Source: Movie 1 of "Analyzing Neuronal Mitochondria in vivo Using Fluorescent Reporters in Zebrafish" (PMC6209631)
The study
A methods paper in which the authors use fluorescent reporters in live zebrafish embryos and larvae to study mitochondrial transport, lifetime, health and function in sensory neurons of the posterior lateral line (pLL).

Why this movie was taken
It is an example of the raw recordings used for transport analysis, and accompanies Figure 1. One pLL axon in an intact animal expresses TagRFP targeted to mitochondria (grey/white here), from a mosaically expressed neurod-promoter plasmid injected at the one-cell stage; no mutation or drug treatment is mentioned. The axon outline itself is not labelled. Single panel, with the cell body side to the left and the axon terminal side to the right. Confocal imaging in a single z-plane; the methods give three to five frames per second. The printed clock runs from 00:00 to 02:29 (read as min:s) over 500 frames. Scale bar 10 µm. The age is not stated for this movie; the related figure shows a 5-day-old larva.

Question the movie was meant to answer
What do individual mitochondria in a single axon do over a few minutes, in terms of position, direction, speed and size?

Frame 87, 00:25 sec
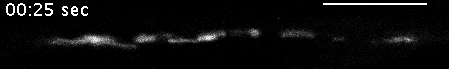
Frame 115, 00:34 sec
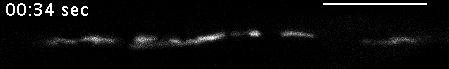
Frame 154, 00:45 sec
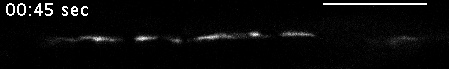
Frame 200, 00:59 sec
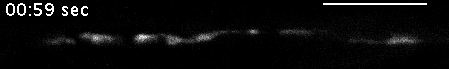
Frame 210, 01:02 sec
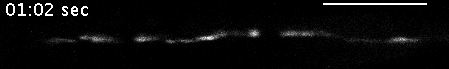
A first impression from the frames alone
Terminal-ward and cell-body-ward travellers use the same side of the axon to pass docked mitochondria. Seen: the thin traveller at 00:25-00:34, the small ones at 01:16 and 01:54-01:59, and the cell-body-ward organelle at 02:16-02:21 all appear on the same flank of the short mitochondrion and in the same offset position in the gap. The long strand at 00:06 lay on that flank too. Known: kinesin and dynein can use the same microtubule polarity array. Inference: docked mitochondria may be anchored to one side of the axon, leaving a shared bundle open to traffic in both directions, rather than separate lanes for each direction. This adds to the notes, which recorded passing but not that the side stayed the same.

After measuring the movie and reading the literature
Most moving mitochondria pass one on one side
In one live zebrafish nerve fibre, four of seven moving mitochondria, two going each way, clearly passed a parked one on the same side, one more probably did, and two faint ones heading for the cell body took a different position in the neighbouring gap, so the shared side is common here but not a rule.

What cannot be tested comes first: there is no axon outline, no microtubule label, no depth and no second movie. The proposed cause, docked mitochondria anchored to one side with a shared bundle left open, is therefore untested.

What is seen concerns one parked mitochondrion in one axon. Seven moving objects passed it. In raw pixels, four put clear extra light on its lower flank, more than any of 30 traveller-free windows: two heading for the terminal and two for the cell body. A fifth, small and terminal-ward, only equals the largest control, although it can be seen there by eye. No passage was clearly on the upper flank. Peak separations are 4.7 to 6.8 px, or 0.45-0.65 µm, but empty controls also produce a weak shoulder at 4.4 px, so the weaker values carry little weight.

Two objects go against a strict rule. Both are faint and both head for the cell body. In the gap beside the parked mitochondrion they cross only 2.1-2.4 px from its level, while the other five cross 4.9-7.1 px from it. Their leftward motion is absent from an empty control. Their side next to the mitochondrion is unresolved, and the first is broadened, so depth or focus may differ. By direction, the gap count is three of three terminal-ward and two of four cell-body-ward in the lower position: too few to show either equality or a bias.

A second site, the round mitochondrion, supports the claim only in part. Fits place one terminal-ward and two cell-body-ward organelles about 4.3 px below it. A fourth fit failed to separate, and in the control test only the two cell-body-ward passages are strong, one of them with extra light on both flanks. Further sites are unresolved or mixed.

The simplest account is crowding. The axon is about 1 µm wide; an off-centre obstacle leaves one side free, and larger movers must use it whichever motor pulls. This is inference. The axon's curve may explain the gap position, and a second labelled axon is not excluded. Two opposite movers do meet on what looks like one curved path, which shows overlap at microscope resolution, not a shared microtubule.

Figure 1 shows this movie and its kymograph, and Figure 2 its measurements, without lateral position. Tracking of fish mitochondria past parked ones is published (PMC6579510). Ten searches found no report of side by direction. What remains new is small: a mostly shared side at one obstacle, with two exceptions.

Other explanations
(a) One shared microtubule bundle open to both motors, with docked mitochondria anchored opposite (first reader). For: overlapping paths of clear travellers in both directions; two opposite movers meet on what looks like one curved path. Against: no microtubule or membrane label; the blur cannot resolve microtubules; 2 of 4 cell-body-ward signals in the gap lie elsewhere. Overlaps with the crowding account. About 0.15.
(b) Partial direction bias: every terminal-ward mover in the gap took the lower position (3 of 3) against 2 of 4 cell-body-ward. For: those counts. Against: far too few, and the two exceptions are also the faint ones, so size or depth is confounded with direction. About 0.07.
(c) The axon curves and travellers mark its midline in the gap. For: tracks form one smooth wave. Against: beside the mitochondrion, traveller and docked organelle lie side by side at the same x. It may explain the gap position, not the flank. About 0.1.
(d) Two labelled axons side by side. For: mosaic label, no outline. Against: the authors state a single axon; paths rejoin the docked line elsewhere. About 0.08.
(e) Drift, focus or fitting artefact. Against: 4 passages exceed all 30 controls in raw pixels. For: it may account for the weak passages and one exception. About 0.05 for the main effect.

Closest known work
Nearest: PMC6579510 (opened, passages read): single mitochondria tracked in 3D in zebrafish sensory axons; parked mitochondria act as roadblocks that raise pausing, and terminal-ward movers spend less time in fast motion there. Same: passing parked mitochondria in live fish axons. Left as new: side of passage, compared by direction, at one parked mitochondrion.
PMC6823667 (opened, passages read): review; motors may switch to less crowded microtubules, and modelling supports passage across organelle jams. Same: bypass. Differs: no side-by-direction measurement in the passages found.
PMC7896009 (opened, passages read): same pLL neurons; nothing on lateral position in those passages.
PMC6245579 (abstract opening only): wall drag and parallel microtubules in small-calibre axons.

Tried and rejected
Background-subtracted track offsets were kept only as a map: the path drawn for the first cell-body-ward strand sampled the short mitochondrion after the strand had left, giving a false -1.0 px. Two-peak fits at x 285-312 do not separate. Two-peak fits alone were judged insufficient, because controls return a shoulder, so a flank-light test with 30 and 25 control windows was added; it downgraded the small traveller and the terminal-ward passages at the dot. Speeds from a check were discarded: edge blur biases them, and positive controls gave variable values with the right sign.

